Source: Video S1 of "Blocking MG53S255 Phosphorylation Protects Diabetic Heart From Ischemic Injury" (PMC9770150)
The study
MG53 is a muscle-enriched protein of the cell membrane repair machinery that also affects insulin signalling. The authors compare wild-type MG53 with a mutant in which serine 255 is replaced by alanine (S255A), in cultured cells and in rodent hearts.

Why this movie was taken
It belongs to a set of three (Videos S1-S3) from a membrane repair test. Cultured C2C12 mouse myoblasts are treated with saponin, which perforates the cell membrane, in the presence of one of three proteins: human serum albumin (HSA, the control), recombinant human wild-type MG53, or recombinant human MG53-S255A. Green is the fluorescent dye FM1-43, used to trace dye entry; the authors measure the change in intensity over baseline (ΔF/F0). No caption or label gives the treatment; from the file order this is probably the HSA control, but that is unsure. Single panel, one colour. Frame interval, total duration and scale are not stated.

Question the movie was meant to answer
Does the green dye signal change over time in a saponin-treated cell, and if so, where and how much?

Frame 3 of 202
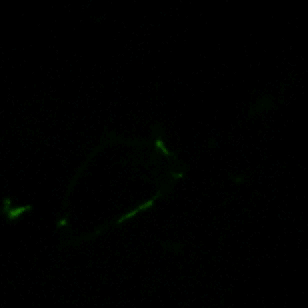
A C2C12 myoblast, a muscle precursor cell, keeps its cytoplasm apart from the medium with a cholesterol-containing plasma membrane. FM1-43 reports on that barrier: it is nearly dark in water, fluoresces once inserted in lipid, and is too charged to flip across an intact bilayer, so it normally labels only the outer leaflet. Saponin complexes cholesterol and perforates the membrane, which should let the dye reach the abundant internal membranes. In other work, MG53 brings vesicles to membrane injuries to form a repair patch, and recombinant MG53 added outside cells also aids resealing. Albumin should lack this activity, so if this is the control, the cell has only its own repair capacity.

The barrier appears largely intact now. FM1-43 traces a thin, faint outline around the cell, while most of the interior, including where the nucleus probably lies, stays as dark as the surroundings. The weak haze inside one end could be membrane sloping through the focal plane or a little endocytosed dye. The few much brighter stretches along the edge are probably folded or stacked membrane, and the bright piece outside may be a neighbour's process or membrane debris. Whether saponin is already present cannot be told, but this serves as the low baseline for ΔF/F0.

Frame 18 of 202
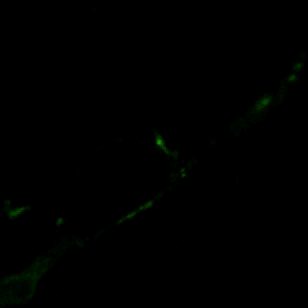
The outlined myoblast is probably beginning to leak at its two tapering ends. A rounded body at its lower tip has risen out of the background over the last few frames, and the far process beyond the opposite end follows, brightening in beads; both were almost unstained at frame 3. In the frames just before, when the recording's black level let faint signal through, a dim neck joined the tip to the outlined body and a dim band joined the far process to it. This favours one long spindle-shaped cell, although closely overlapping neighbours could look the same.

The stain fills the lower taper and rims a dimmer centre at the tip, perhaps a fluid-filled swelling, since the larger dark area in the broad middle is a better candidate for the nucleus. Dye passing through saponin pores into ER and other internal membranes would explain the fill. The ends may load first because they have much surface for little volume, but stronger surface staining or endocytosis is not excluded. The stained fragment outside the cell fades meanwhile, so a brighter recording does not explain the gain.

The broad middle stays dark. Its thin outline drops out on alternate frames with the black level, so its present faintness is not membrane loss.

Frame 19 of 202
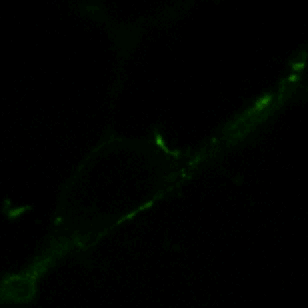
The myoblast is still gaining FM1-43 at both ends, although most of the step from the previous frame is not dye entry. Faint signal rises almost everywhere at once because the black level changes on alternate frames. Compared with frame 17, which has the same black level, the lower taper is about half again as bright and the far process more than half again, while the cytoplasm near the dark centre has barely changed. Stain is therefore building up from the ends, as expected if saponin opens pores there first and the dye binds membranes as it spreads inward.

The lifted signal also reveals more anatomy. The far process is a broad, tapering cell region with granular stain across its width, not just a slender thread. A very dim, branched cell above appears, with a process reaching toward the main myoblast. It too is slightly brighter than at frame 17, so it is probably gaining some membrane stain, perhaps only on its surface.

The broad middle of the main myoblast keeps its faint edge around a nearly dark interior, so dye has not clearly reached it.

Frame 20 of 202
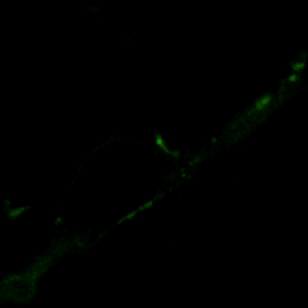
The myoblast's ends keep loading with FM1-43, even though the faint haze has dropped out again across cells and background with the black level. Compared with frame 18, which has the same low black level, the lower taper and the far process are both more than twice as bright where faint stain can be measured, and granules now reach closer to the broad middle. FM1-43 bound to internal membranes would not leave every cell within one frame, so the loss of haze since frame 19 is not dye escaping.

The lower taper keeps its stain up to the rim around the dimmer tip, and the far process stays stained across its width. Steady accumulation at both ends fits dye entering through saponin pores better than static folds of surface membrane, although endocytosis could still contribute.

The broad middle has only a thin edge around a dark interior, so dye has not visibly reached the cytoplasm around the probable nucleus. The branched cell is almost entirely below threshold again, which hides whether it is still gaining stain.

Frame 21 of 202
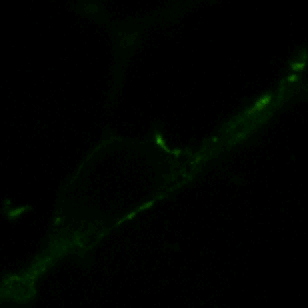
FM1-43 continues to accumulate in the myoblast and is moving inward from its ends. The return of faint signal across cells and part of the background since frame 20 is the black level, but against frame 19, with the same black level, the lower taper is nearly a third brighter and the cytoplasm just inside it is brighter too. The far process gains less, and the cytoplasm above the nucleus hardly changes. The bright membrane folds hold their intensity, so the gain is in the cytoplasm and not in the recording as a whole.

A weak haze now fills the end of the broad body facing the lower taper and surrounds a darker oval, probably the nucleus. The haze grades into the stained taper without a boundary, which supports one continuous cell with dye spreading along its internal membranes, or with pores opening progressively toward the middle.

The branched cell above is also a little brighter than at frame 19. It therefore seems to be picking up some membrane stain, though far less than the main cell's ends.

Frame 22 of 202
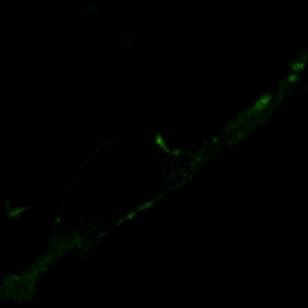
The myoblast's ends are still gaining FM1-43. The faint haze and most of the branched cell have dropped below the black level again, but compared with frame 20, which has the same black level, the lower taper is more than half again as bright and the stain beyond it has spread farther into the broad body. The bright membrane folds are slightly dimmer, if anything, so the gain belongs to the cytoplasm.

Granular stain lies at both ends of the dark middle, grading into the lower taper on one side and the far process on the other. This is the pattern expected of one bipolar, spindle-shaped myoblast with its broad middle largely filled by a nucleus. The dark interior is then a weak sign of an intact barrier, because nucleoplasm has little membrane for FM1-43 to bind and could stay dark even after saponin opened the surface.

The grains are probably internal membranes reached through pores, as they accumulate within a few frames in both ends, but endocytic vesicles cannot be ruled out without knowing the frame interval.

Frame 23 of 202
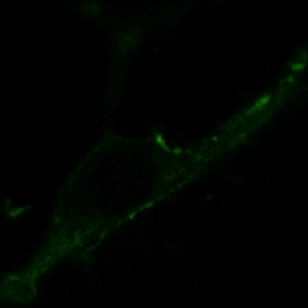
The myoblast is clearly loading with FM1-43, and the stain is now closing on the nucleus from both sides. The rise in faint spots everywhere since frame 22 is the black level, but against frame 21, with the same black level, the lower taper is more than a third brighter, the cytoplasm inside it more than half again as bright, and the cytoplasm on the far side of the nucleus also more than half again. The outermost parts of both ends gain less, so the front of loading is moving inward.

A dim haze surrounds a darker oval, probably the nucleus, and continues into the granular cytoplasm at both ends, which favours one spindle-shaped cell. No bright rim marks the oval's edge. The dye may simply not have reached the nuclear envelope and adjoining ER yet, so the missing rim does not argue against pores elsewhere in the surface.

Along the lower flank a thin membrane line now bows outward around a small unstained pocket, perhaps membrane beginning to lift from the cortex. The branched cell is brighter than at frame 21 as well, but remains very dim.

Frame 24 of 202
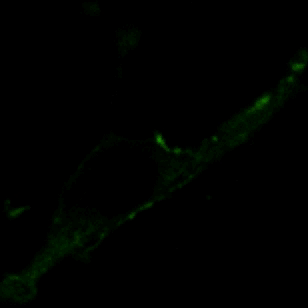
FM1-43 loading of the myoblast continues, hidden from frame to frame by the black level. The weakest signal has dropped out since frame 23, but compared with frame 22, at the same black level, the cytoplasm inside the lower taper and the cytoplasm on the far side of the nucleus have both more than doubled in measurable stain. The thin cytoplasm above the nucleus is only just beginning to show. Dye is therefore reaching the broad middle last, from both ends.

Granular stain runs without a break from the rimmed lower tip into the broad body, and again from the far process into the other side, which supports one long cell. Accumulation at this pace in bulk cytoplasm fits dye passing through saponin pores and binding ER and other organelles better than surface folds, which keep nearly the same intensity.

The unstained pocket on the lower flank remains outlined by a thin membrane line although the haze is gone, so it is a real structure, probably an early bleb or a gap under a membrane fold. The branched cell leaves only a faint patch above threshold.

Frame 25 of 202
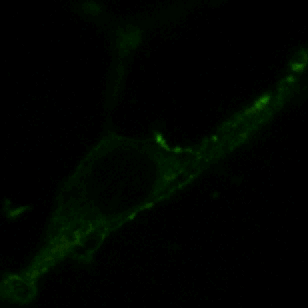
FM1-43 has now reached the cytoplasm all round the myoblast's nucleus, so its surface barrier is failing. The return of faint signal since frame 24 is the black level, but against frame 23, at the same black level, the cytoplasm beside and above the nucleus is about half again as bright. The lower taper gains less, and the tip and far process have nearly levelled off. Loading thus began at the ends and is arriving last in the middle, probably because the thin ends were opened or filled first.

The nucleus stands out as a darker oval with no rim brighter than its surroundings, so the nuclear envelope is not stained more strongly than the adjoining cytoplasm. The stain is strongest as clumps in the lower tapering cytoplasm, most simply ER and other organelles reached by the dye, although endocytic vesicles could look similar.

Beside these clumps the unstained pocket on the lower flank is larger and its thin wall bulges outward. It is probably a bleb inflating where the membrane has come away from its actin cortex, as water follows ions into a leaky cell.

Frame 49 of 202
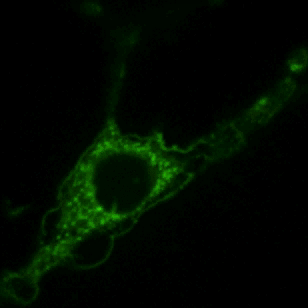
The main myoblast's barrier has failed widely: FM1-43 floods the cytoplasm around the nucleus, most simply through saponin pores, to about five times its frame 25 level. The rise is steepest up to about frame 40 and then slows. The branched upper cell brightens slightly at first but ends where it began, and the stained fragment outside fades, so a brighter recording cannot explain it. The dye resolves into a dense granular mesh, probably ER and other organelles, while the nucleoplasm, poor in membrane, stays dark. A stained spur into the nucleus is probably a fold of its envelope.

The surface also comes away from the cell body. The lower-flank pocket inflates into a thin-walled, nearly unstained bleb, with most growth in the first ten frames, and another forms on the opposite flank, probably as water enters through a leaky membrane detached from its actin cortex. The part of the far process nearest the body loses its granular stain, leaving thin membrane outlines, and the rest gathers into separate hollow compartments. The rimmed tip, now hollow, is probably another bleb rather than a nucleus. Any resealing has not yet stopped dye accumulation.

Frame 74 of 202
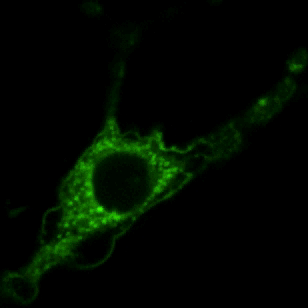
The main myoblast is still leaky or already loaded, but its dye uptake has slowed sharply: perinuclear FM1-43 rises only modestly over the whole interval, compared with the flood before frame 49. The internal membranes may be nearing equilibrium with the dye outside, or some pores may have closed. A plateau alone cannot separate these, so it is not evidence of repair.

The stained mesh now reads more as separate bright dots in a diffuse haze, perhaps ER and other organelles swelling or breaking into vesicles after ion and water entry. The nuclear spur shortens gradually to a stub and the nuclear outline becomes smoother. An envelope fold flattening would explain this, but a slight focus shift is possible, since the nucleus does not clearly enlarge.

The large flank bleb stops growing and its wall looks slacker, while a small arch of membrane lifts from the upper edge. Pressure-driven swelling has therefore probably eased, with local detachment continuing. The branched cell stays faint, so uptake remains strongly cell-specific.

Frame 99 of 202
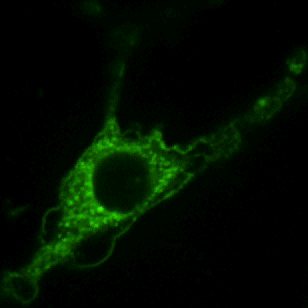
The main myoblast has reached a near-plateau: its internal membranes hold about as much FM1-43 as before, and the slight rise in diffuse haze after roughly the midpoint also appears in the nucleus and the cell-free background, so it is not clear evidence of further entry. Dye binding near equilibrium, or pore closure, would still both give this result.

The individual bright dots around the nucleus largely keep their positions throughout. Intact myoblasts normally move vesicles and organelles along microtubules using ATP, so transport has probably stalled after ion and ATP leakage, although the unknown frame interval limits that inference.

The surface remains deformed rather than recovering. The flank blebs neither grow nor retract, suggesting that swelling pressure has dissipated and the cortex is not pulling them back. The arch of membrane over the upper edge stays lifted, and the far process remains divided into the thin-walled hollow compartments that had already formed by frame 49, probably by local swelling or vesiculation. The branched cell still shows no comparable dye loading.

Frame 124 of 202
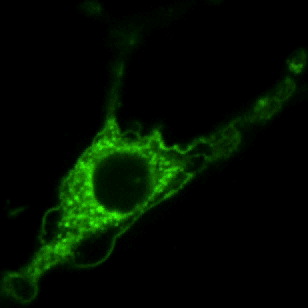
The main myoblast brightens again after its plateau, by about a third around the nucleus and mostly after frame 105, but this is not clear evidence of renewed dye entry. The wall of the flank bleb, the branched cell and the stained fragment outside the cells all rise by a similar fraction. Pores in one cell cannot do that. More FM1-43 reaching every membrane, or a brighter recording, would explain it, and the movie cannot separate these. Dye still partitioning into ER and other organelle membranes through open pores could contribute, but it is not needed. The nucleus looks little brighter at this frame only because the black level is low; at matched black level its signal rises too, probably as blur from the cytoplasm above and below.

The cell otherwise looks structurally arrested. The same bright dots stay beside the nucleus, consistent with stalled transport, and the flank blebs hold their size and outline, so nothing suggests that the cortex is reattaching or pulling them in. A thin membrane loop over the upper edge is clearer, perhaps further local lifting or just more dye in it. The branched cell remains faint.

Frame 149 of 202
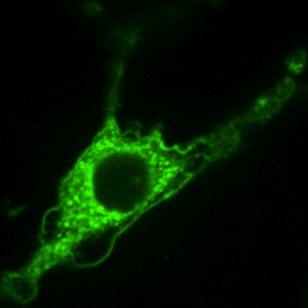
The main myoblast is still brightening, with no sign yet of a loading limit: perinuclear stain rises by roughly a quarter at matched black level. The flank bleb's wall, the branched cell and the stained fragment outside rise as well, but by only about half to two-thirds as much. Most of the rise is therefore probably shared by all membranes, from more available dye or a brighter recording. The extra gain in the main cytoplasm leaves room for continued FM1-43 entry through pores that remain open, although a non-linear recording could also exaggerate it.

Nothing suggests structural recovery. The bright dots beside the nucleus keep their places, the flank blebs stay unretracted, and the loop over the upper edge persists, as expected if transport and cortical contraction have failed. The tip bleb and far-process compartments look hazier inside, in step with the general rise, so this need not mean that dye is entering them.

The branched cell's process remains dim right up to its contact with the loaded myoblast. This sharp step supports two separate cells, with dye bound to one cell's membranes not spreading appreciably into the next.

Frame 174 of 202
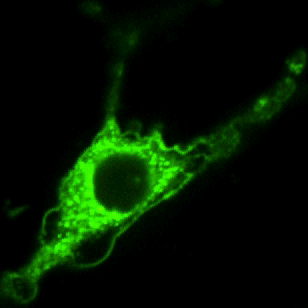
The main myoblast continues to brighten, its perinuclear membranes gaining about a fifth at matched black level. The bleb wall, the branched cell and the fragment outside gain somewhat less, so much of the rise is again shared by all membranes. The remaining excess is modest support for FM1-43 still entering through open pores, although a non-linear recording could produce it. The black medium at the end of the interval is only the black level. The nucleus gains faint signal with the cytoplasm, which probably reflects blur from stained membranes above and below it, or a trace of dye.

The densest membranes beside the nucleus now look close to the recording's ceiling, so clipping may hide some of the uptake there.

The cell shows no structural recovery. Organelle dots and flank blebs keep their places, and a faint isolated spot persists inside the nucleus, possibly a deep fold of the envelope seen in cross-section. The branched cell remains dim, so loading is still cell-specific.

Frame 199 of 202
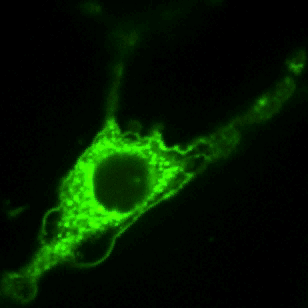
The main myoblast's brightening has nearly stopped. At matched black level its perinuclear membranes gain only a few per cent, and the bleb wall and branched cell gain as little, so there is no clear further dye uptake, although uptake in the brightest membranes could be hidden by clipping. Open pores with dye near equilibrium, or pores that have closed, remain equally possible.

The cell stays structurally arrested. The bright organelle dots, nuclear spot, slack flank blebs and upper membrane loops all keep their places, so near the end of the recording nothing suggests renewed transport or cortical retraction. Overall, perinuclear signal rose in two stages: an early flood that entered from the cell's ends and nearly levelled off by frame 99, then a further near-doubling between about frames 105 and 175. Only the first stage is clearly entry into this cell. The second was largely shared by the bleb walls, the branched cell and the fragment outside. The early flood fits failed or late repair, as expected for an albumin control, but one cell cannot identify the treatment. The branched cell remains dim, so its barrier may have largely held.

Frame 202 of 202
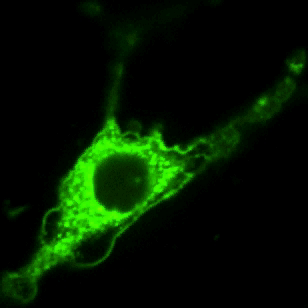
The main myoblast ends the recording loaded with FM1-43 and shows no visible change over these last frames. Its perinuclear membranes keep their signal and the nucleoplasm stays dark, while the medium only flickers with the black level, so there is no sign of further entry or of dye loss. Steady stain cannot show whether the pores are still open, because dye already bound to internal membranes would probably remain for some time after resealing.

The organelle dots and slack blebs hold still while a tiny stained particle drifts in the medium. Enough time is therefore passing for some movement to show, which modestly supports stalled transport. The branched cell remains dim, so the difference in loading between the two cells lasts to the end.

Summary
A myoblast's plasma membrane normally keeps FM1-43 on its outer leaflet. Pores opened by saponin should let the dye reach internal membranes, where it fluoresces strongly (PMC7432481). At frame 3 the main cell had only a faint outline and a few bright edge folds, so its barrier looked largely intact. From about frames 11-19 its lower tip and far process filled with granular stain. Across frames 18-25 the black level flickered on alternate frames, but frames with matching black level show stain rising steadily and moving inward from both ends to the nucleus. Between frames 25 and 49 dye flooded the perinuclear cytoplasm to about five times its frame 25 level, while flank blebs swelled, mostly by frame 35, and the far process partly emptied and broke into compartments. Uptake slowed sharply by 74 and nearly levelled off by 99. Perinuclear signal then nearly doubled again between about 105 and 175 before levelling off. Bleb walls, the branched cell and a stained fragment outside rose roughly 1.6-1.8 fold over the same period, so most of this second rise is not specific to entry into the main cell. The nucleus stayed comparatively dark and the blebs did not retract. Nothing showed structural recovery, but stable stain cannot reveal whether pores had closed.

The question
Yes: FM1-43 signal rises strongly in the main cell, first at its ends and then most strongly in the granular cytoplasm around the nucleus. Perinuclear signal goes from about 2 on the 255-level scale at frame 3 to 12 at 25, 65 at 49, 97 at 99 and 190 at 175. The nucleoplasm and bleb interiors gain much less, and the branched neighbour far less. A reliable ΔF/F0 cannot be given: the black level cuts the baseline almost to zero, the brightest membranes approach the ceiling late, and the second rise includes a factor shared with debris outside the cells. Frame times are also missing. In the two companion movies, whose treatments are also unlabelled, cells brighten more slowly and stay much dimmer. Heavy early loading fits an albumin control, but one cell per movie cannot identify the treatment.

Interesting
1. Stain enters at both tapering ends and reaches the middle last, about ten frames later. Thin ends may be perforated or filled first, with dye slowed by binding membranes as it spreads. I am confident of the order, not the cause. Tests: label saponin-accessible cholesterol and record with known intervals.

2. The branched neighbour gains a little stain early but stays dim, although its process appears to meet the loaded cell. It may have less accessible cholesterol or repair better, though focus and local saponin exposure could contribute. I am confident of the difference, not its cause. Tests: z-stacks, a cholesterol probe and many cells per dish.

3. Blebs grow early, largely exclude stained organelles and never retract. Cortical detachment followed by loss of actomyosin contraction is plausible. Persistence is clear; the mechanism is a guess. Tests: image labelled actin and myosin, add osmotic protectant, and measure ATP.

4. Cytoplasmic stain resolves into dots that hold their positions from about frame 75, while the far process becomes hollow compartments. This could mean organelle vesiculation and stalled transport, or ordinary organelles newly revealed by dye. I am moderately sure of the arrest and unsure of vesiculation. Test: label ER, mitochondria and microtubules before saponin.

